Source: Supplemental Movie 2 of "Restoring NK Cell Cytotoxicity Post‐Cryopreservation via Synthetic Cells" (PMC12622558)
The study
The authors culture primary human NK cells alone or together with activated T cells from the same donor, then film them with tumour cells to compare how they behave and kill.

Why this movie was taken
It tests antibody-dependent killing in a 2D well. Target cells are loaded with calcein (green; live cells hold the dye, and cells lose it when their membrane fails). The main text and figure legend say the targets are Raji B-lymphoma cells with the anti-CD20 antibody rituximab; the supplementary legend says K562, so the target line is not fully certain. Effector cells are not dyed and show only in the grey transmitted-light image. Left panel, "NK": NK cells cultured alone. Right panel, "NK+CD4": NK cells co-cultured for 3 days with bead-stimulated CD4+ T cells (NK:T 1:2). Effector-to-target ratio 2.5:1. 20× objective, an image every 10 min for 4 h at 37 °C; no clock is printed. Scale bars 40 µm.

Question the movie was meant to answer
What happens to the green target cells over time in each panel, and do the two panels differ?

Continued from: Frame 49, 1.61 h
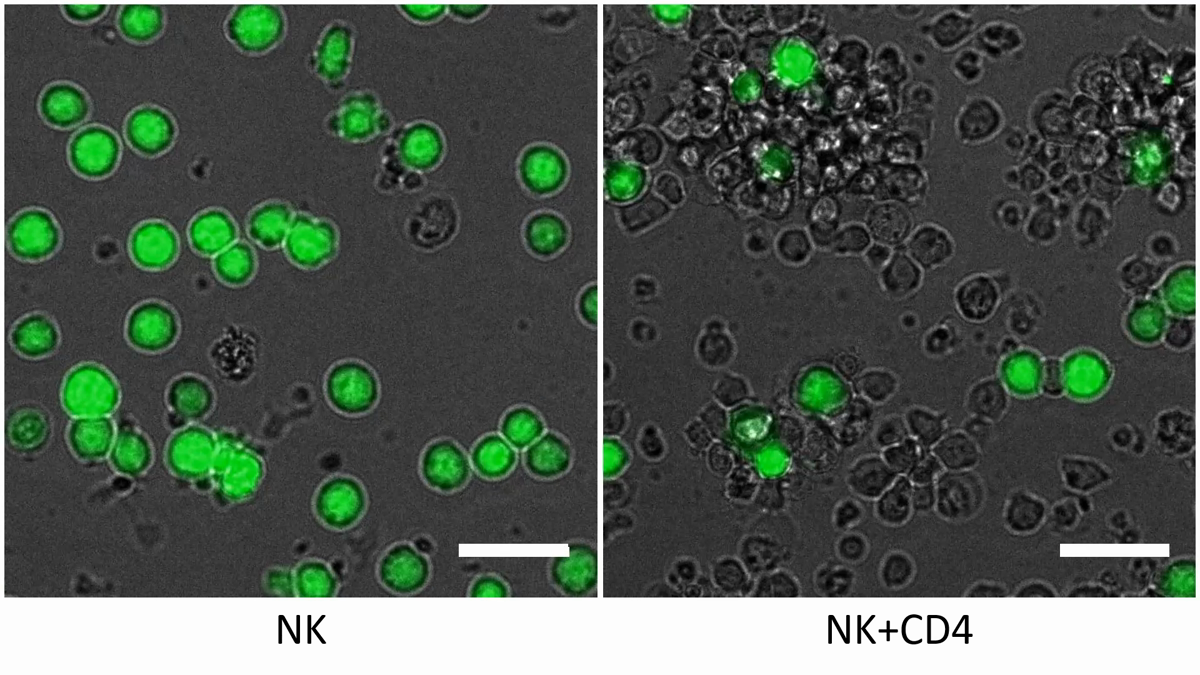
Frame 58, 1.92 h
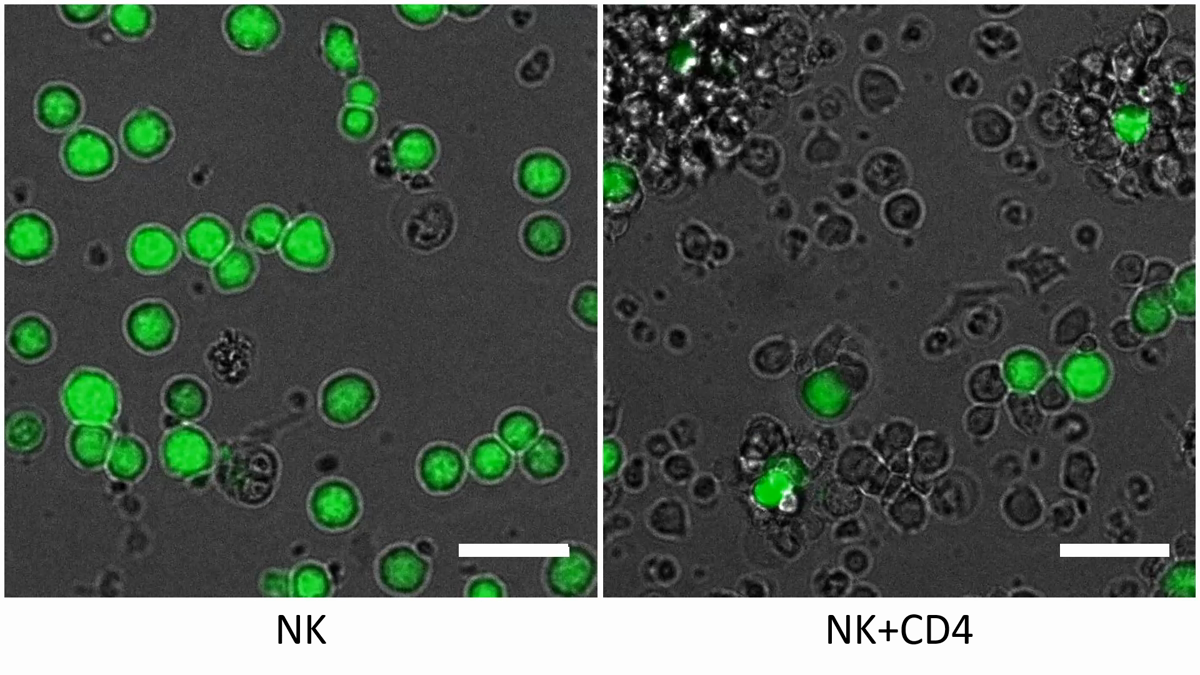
NK cells cultured alone now get a second likely kill, and it shows injury ending in lysis. The lower blebbing target loses about nine tenths of its calcein in one imaging step, leaving a swollen, vacuolated ghost with dyed specks, while its touching neighbour stays full. About an hour of blebbing (six 10-minute steps) before abrupt rupture suggests apoptosis ending in secondary necrosis; granzyme-induced necroptosis, in which NK-attacked epithelial targets bleb and then rupture (PMC8323222), a late perforin hit or spontaneous death remains possible. The upper-group target that had just erupted into blebs becomes two smaller, smooth, calcein-filled bodies in contact, either fragments or lobes of one cell. The central lobed target smooths again, so deformation does not always lead to death.

The NK+CD4 effectors contract the large aggregate into a thicker, compact mass. Its brightest target and a dim one disappear together during that compaction, leaving one faint target: simultaneous loss inside a thickening mass makes burial at least as likely as lysis. The outer cluster's patchy target looks bright and compact again; leaked calcein would not return, so effectors had probably masked it. More effectors surround the bridged pair, which still holds its dye.

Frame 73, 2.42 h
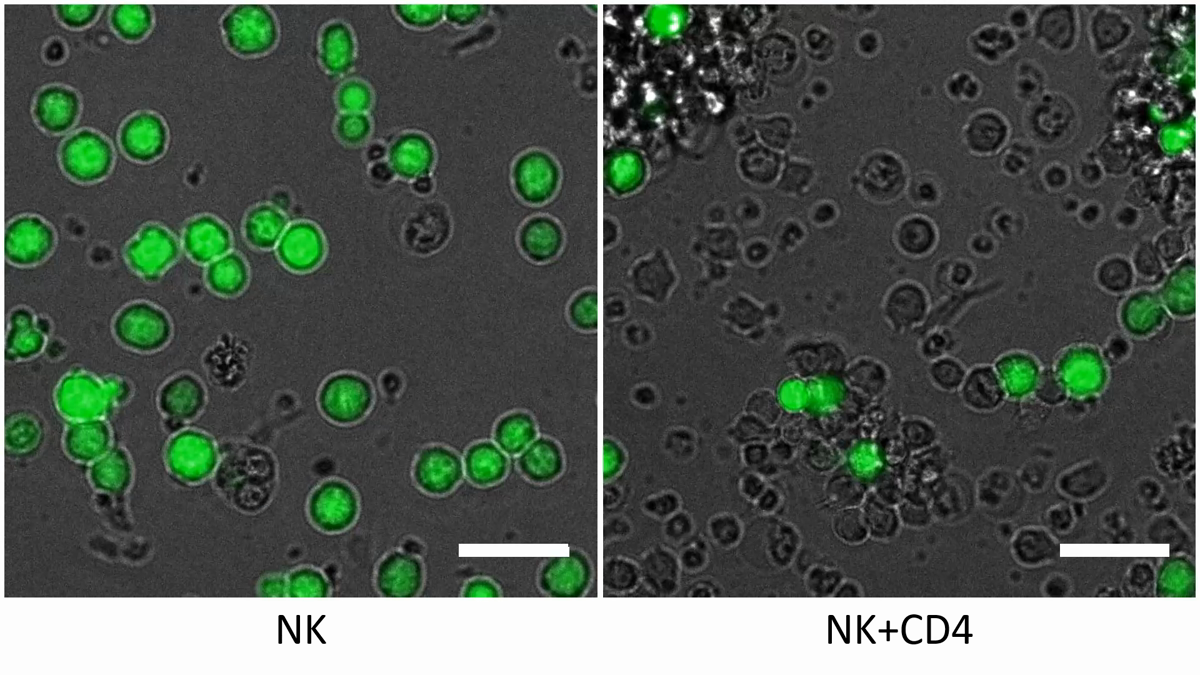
The NK+CD4 effectors are binding and injuring targets more than lysing them in this interval. After about two hours of contact, both bridged targets change from smooth to grainy with a fuzzy, budding rim while staying full of calcein, probably early cortical blebbing beneath a sealed membrane. Nearby, effectors gather a lone target and the lower-left clump into one rosette. The clump's two bodies separate there, both well filled, so the earlier patchiness was probably masking by effectors. One now has a spiky outline; a separate pale body with a trace of calcein beside them is probably an older kill. A bright target also reappears in the large aggregate as it shifts, so burial explains at least part of the loss seen during compaction, unless this cell entered from outside the view.

In the NK panel, no new lysis is clear, but three targets roughen or bleb within about 20 minutes. The one near the left edge shrinks and becomes lobed among undyed bodies, suggesting attack. Elongated undyed cells, probably crawling effectors, lie beside a target in the lower group, and small undyed bodies are now about four times as numerous as at the start, so NK-cell contact may be becoming commoner there.

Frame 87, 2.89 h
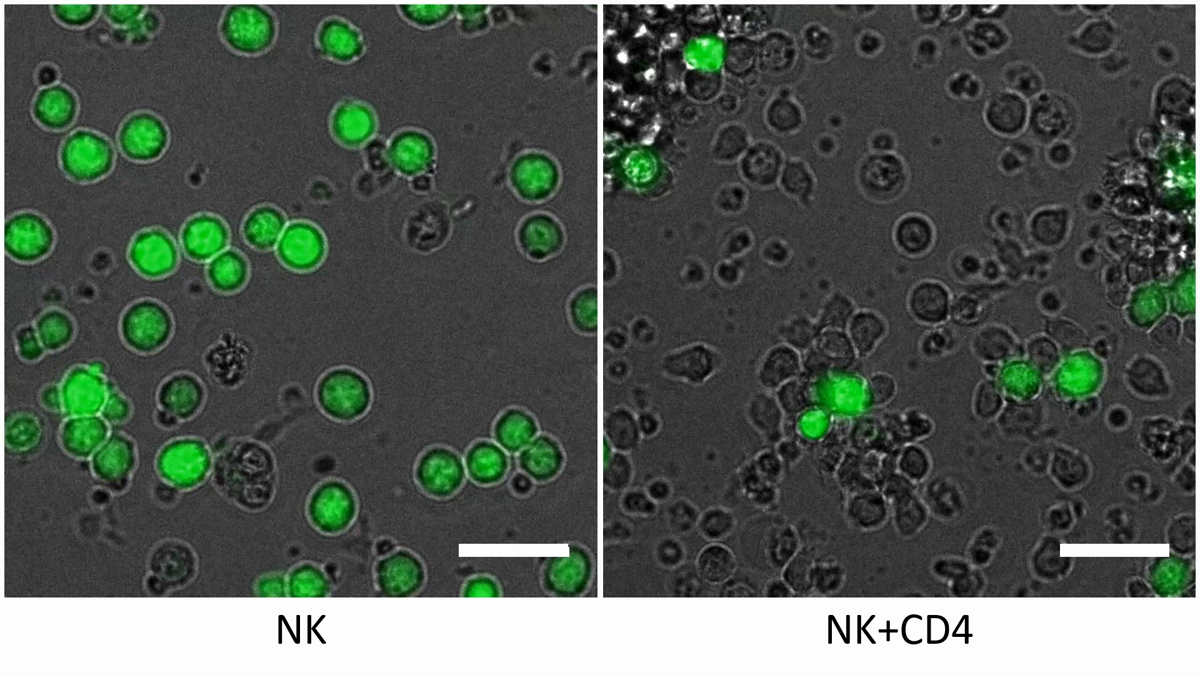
The NK+CD4 effectors now haul targets together without lysing them. In the rosette, the spiky target is pulled up to the other two and rounds out, and the three draw into one packed group with elongated effectors fanned around it, probably through adhesion and crawling. All three keep their dye. One bridged target turns grainier and slowly dims, while its partner stays bright. Above the rosette, a target at the aggregate's lower margin turns from evenly filled to speckled within one imaging step, with few cells visibly over it; internal vacuolation or early leakage is likelier than masking, but it is not yet lysed.

In the NK panel, a top-edge target breaks into dyed lobes in one step, and the large target on the lower-left side blebs all over without leaking. A pale granular cell appears near the lower edge where no target stood, so it probably drifted in. The upper group's two small touching bodies become a single round, evenly filled one, so they were probably connected lobes of one cell that has recovered its shape, though separation and loss of one piece remains possible.

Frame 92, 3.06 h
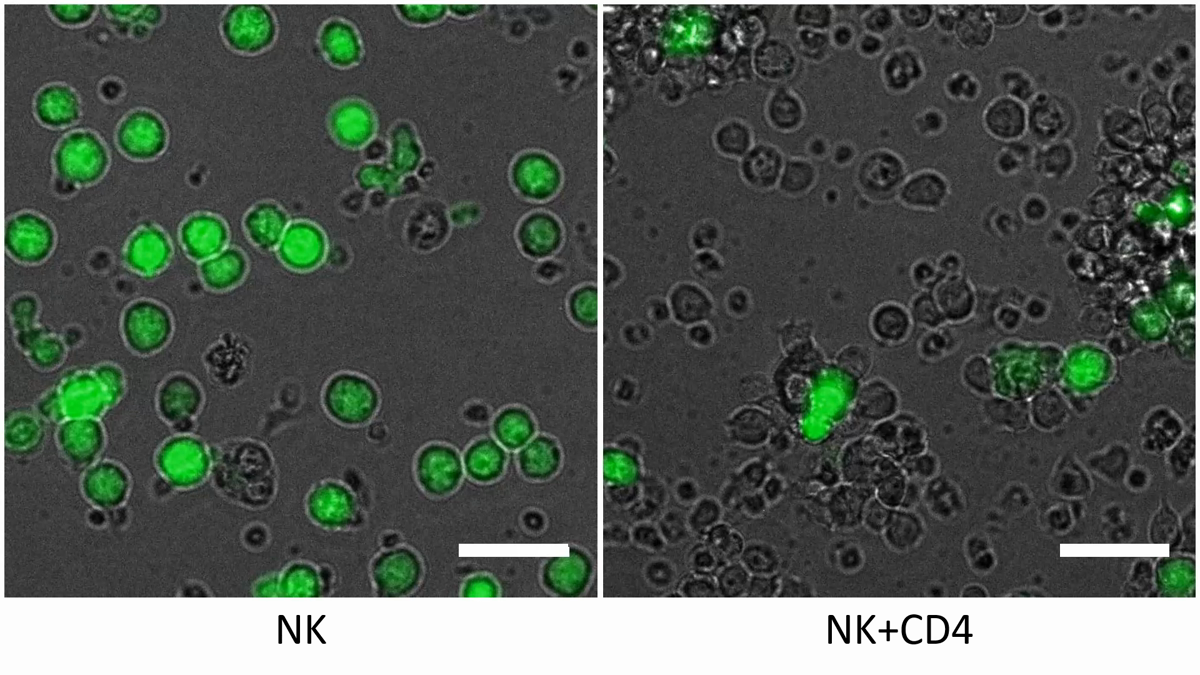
The NK+CD4 effectors now appear to push one of the long-held bridged targets from injury to membrane failure. In two imaging steps it goes from grainy to speckled, then to a wider body about half as bright, with a ragged edge, while its effector-held neighbour stays bright. The visible blebbing began about 50 minutes (five steps) earlier, so slow apoptosis or accumulated hits fits better than a single rapid lethal hit. In the rosette, effectors press the dyed targets into one elongated mass that stays bright, so they have been squeezed together but not lysed. The speckled target at the large aggregate's margin disappears as the aggregate withdraws toward the corner; it may have left the view or been drawn against the brighter target there, whose dyed outline is now about a third larger, so it does not count as a kill.

In the NK panel, the target that small undyed bodies have gripped since 0.44 h first puts out a small protrusion, then collapses into dim, irregular dyed lobes, probably apoptotic break-up. About three hours of near-continuous contact makes attack by those bodies the likeliest cause, and shows how slowly they act. The left-edge target also stretches into lobes. Most others keep their calcein.

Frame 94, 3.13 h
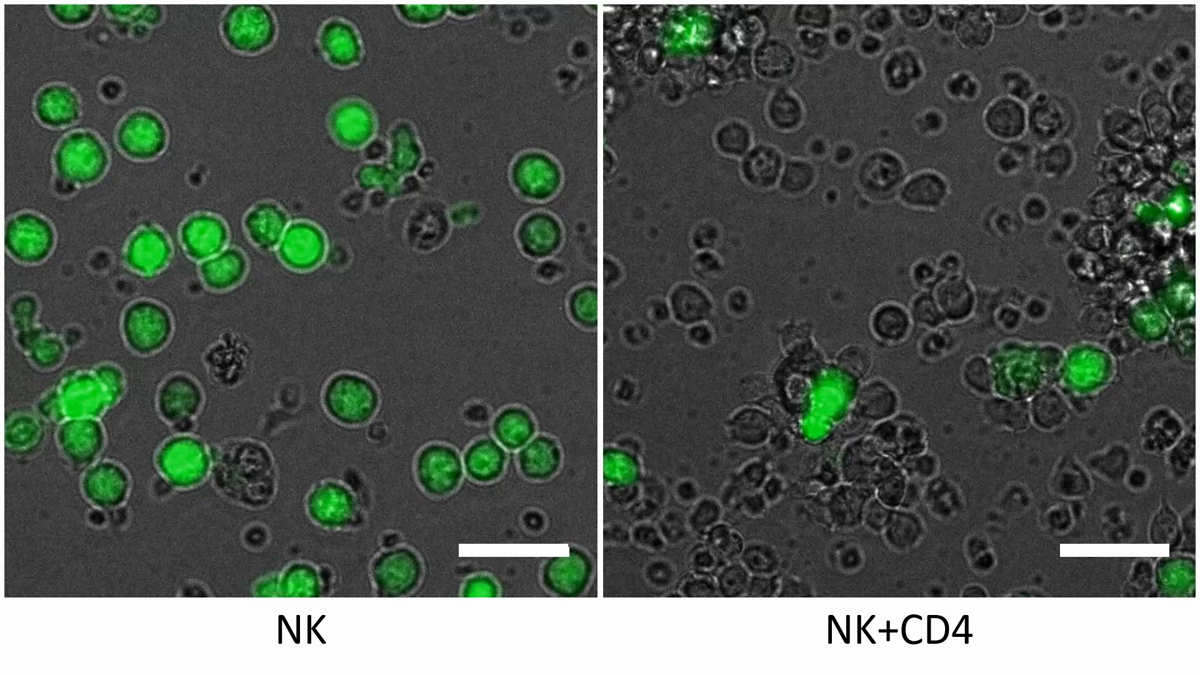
Neither population visibly changed: even the motile effectors in the NK+CD4 rosette keep exactly the same outlines. These frames are closer together than the 10-minute sampling and probably repeat one exposure, so the stillness does not show that crawling, killing or leakage has paused.

The state they hold still helps separate injury from lysis. The failing bridged target in the NK+CD4 field keeps speckled, residual calcein, so its membrane failure is probable but its loss of dye is incomplete, while its neighbour and the squeezed rosette mass remain bright. In the NK field, the collapsed upper target also keeps dye in its irregular lobes, which fits apoptotic break-up before full rupture, and most other targets are round and filled. The next true time point is needed to tell whether either damaged target goes on to lyse.

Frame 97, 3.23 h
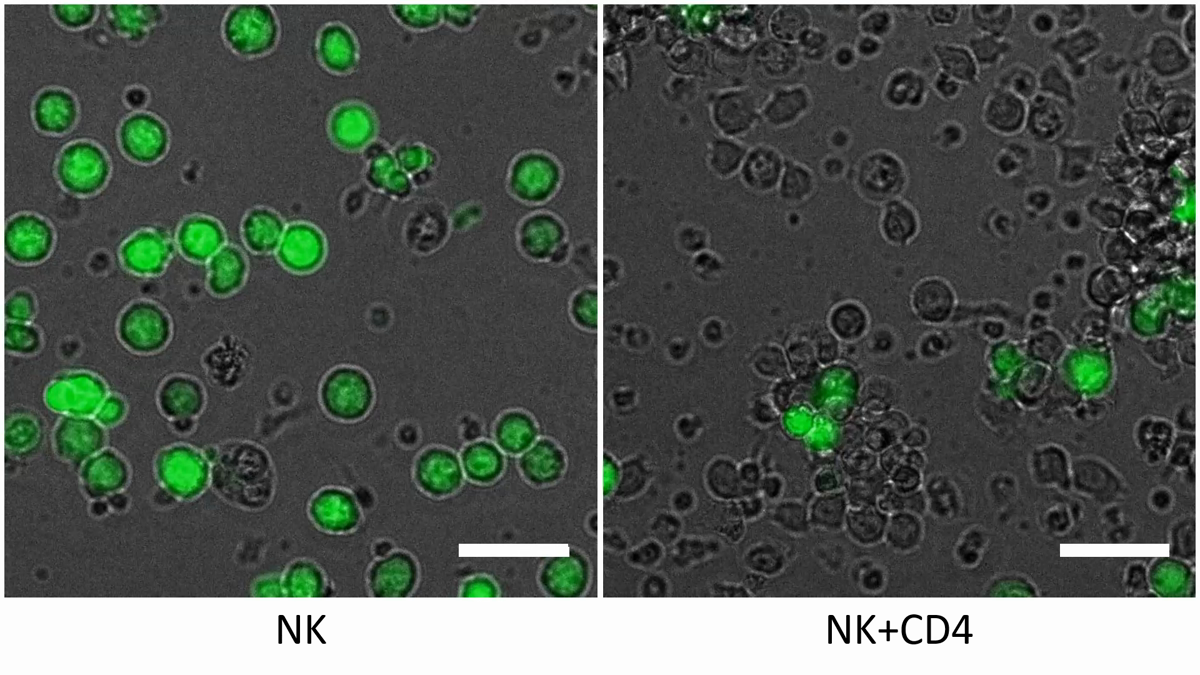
The NK+CD4 effectors carry the failing bridged target close to complete lysis: in one imaging step its wide, speckled body is reduced to small dyed patches, with an undyed round cell beside them. This supports the membrane failure I suspected, although that cell could cover part of the remnant. Its neighbour still holds calcein after the same long contact, so the outcome differs between individual targets. In the rosette, the squeezed mass resolves into the three targets gathered earlier: a larger, grainy one now about a third dimmer than before, and two bright ones only about 11–13 µm across, against about 16 µm for most targets early in the movie. The small ones look shrunken, probably apoptotic, but remain sealed; the larger may be leaking slowly. Nearby effectors look more angular, and one trails a long process, as crawling cells do.

In the NK panel, injury spreads without clear lysis. A target in the central row turns ragged with new blebs, and the lower-left target's blebs consolidate into a large lobe and a small satellite. The collapsed upper target gathers into compact, brighter lobes whose total dye has hardly fallen, so its membrane is probably still sealed.

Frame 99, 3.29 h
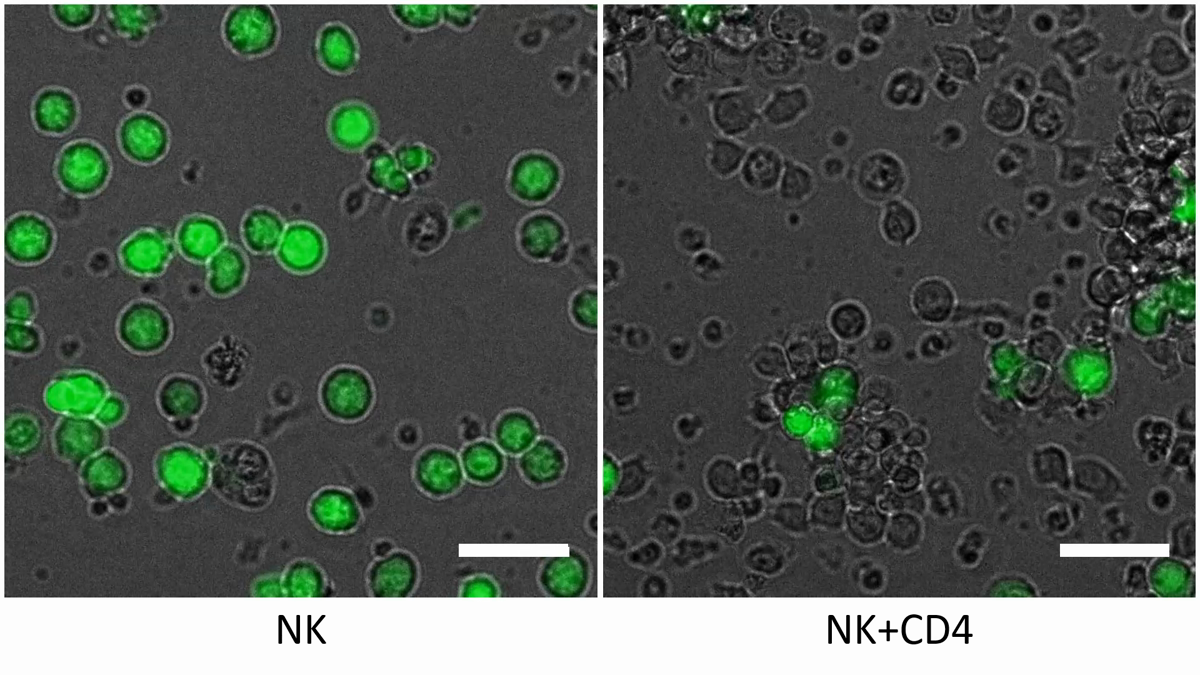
Neither population visibly changed: every target, effector and rosette outline is the same. As at 3.13 h, these frames are spaced more closely than the 10-minute sampling and probably repeat one exposure, so they do not show that crawling or killing has paused.

The held state still shows how the two fields differ. In the NK field most targets remain round and calcein-filled. What is probably the vacuolated ghost from 1.92 h still lies against a bright neighbour, so one target's lysis has not spread to the cell touching it. This fits individually delivered or spontaneous death better than general toxicity. In the NK+CD4 field few targets still hold dye, and most of them sit in or beside effector clusters. Lysis probably explains much of that scarcity, but burial and cells leaving the view contribute, so the remaining count overstates killing. The failing bridged target keeps its small dyed patches, so its final leakage remains unconfirmed.

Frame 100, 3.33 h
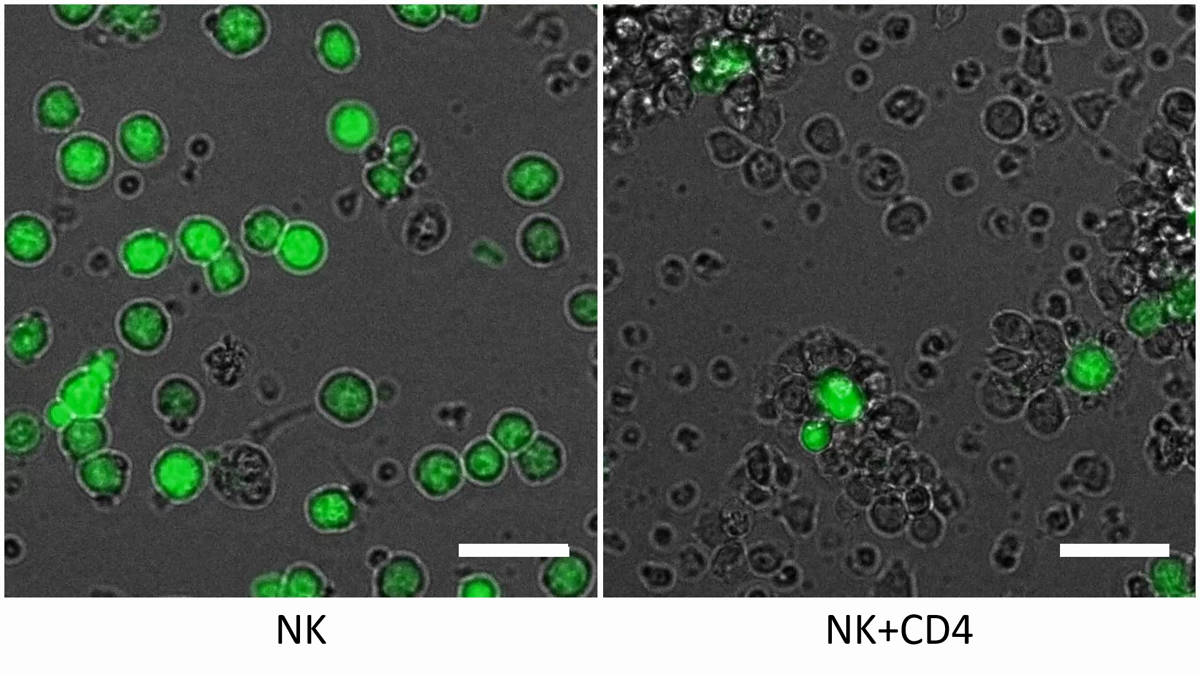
The NK+CD4 effectors have now probably finished the long-held bridged target: its last dyed patches are gone, and a ring of undyed cells surrounds granular debris beside its still-bright neighbour. Burial is less likely, because the effectors have spread around the remnant rather than piling over it. About 70 minutes (seven imaging steps) thus separated visible blebbing from near-complete dye loss. In the rosette, effectors have closed around one large, bright oval and one small dyed body; two of the three targets there have probably slid over each other, since no new debris appears. The dyed mass at the large aggregate's edge, partly cut off at the previous step, is fully in view again and looks patchy and broader than a single target; it could include the speckled one lost at 3.06 h, so that loss still should not be counted as a kill.

In the NK panel, the lower-left target extends a chain of dyed lobes, while the ragged central-row target smooths and the left-edge target rounds. Their cortices are still remodelling inside sealed membranes, and no new lysis is clear.

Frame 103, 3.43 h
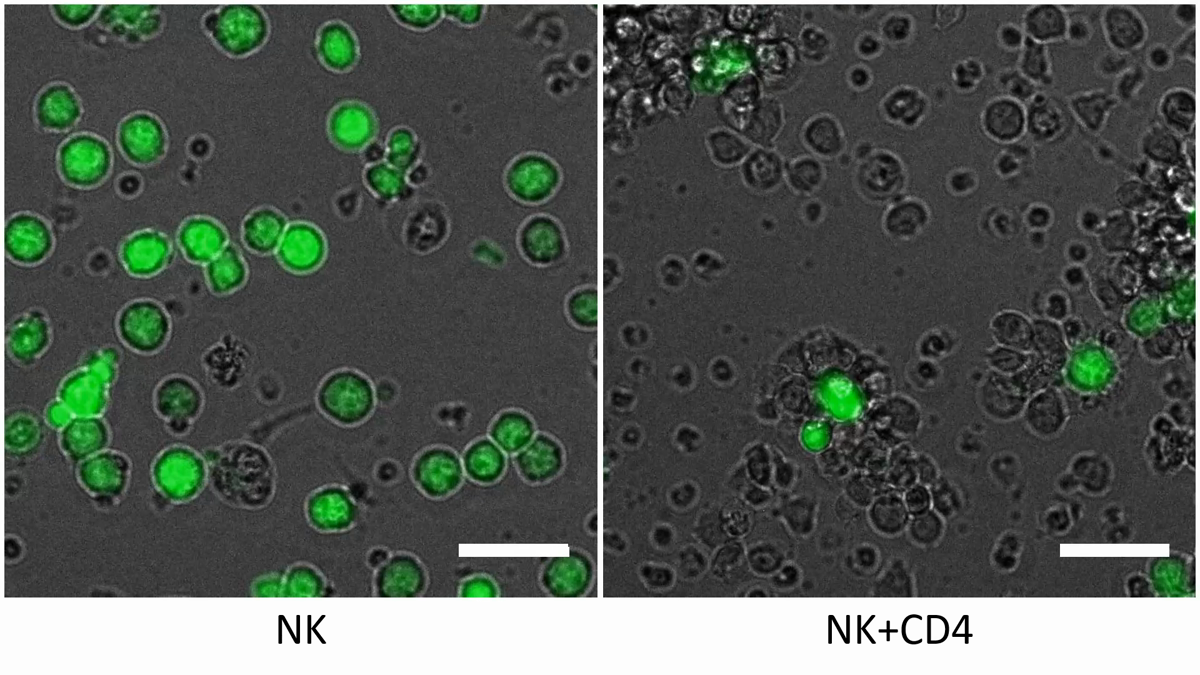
Neither population visibly changed: the targets, ghosts and effector clusters keep the same outlines and calcein patterns, including the blebs, which had been reshaping between true time points. This probably repeats one exposure again, so it says nothing about whether killing or crawling has paused.

The held state shows that close contact and lysis are separable in both fields. In the NK field, small undyed bodies, either effectors or debris, sit against several round targets that still hold calcein, so any attack there has not opened their membranes. The lower-left target's lobes are as bright as its main body, which fits blebs enclosed by intact membrane. In the NK+CD4 field, the surviving bridged target and the rosette's bright oval remain calcein-filled despite many surrounding effectors. Those effectors may include T cells or spent NK cells, or the targets may be relatively resistant; this movie cannot distinguish these possibilities.

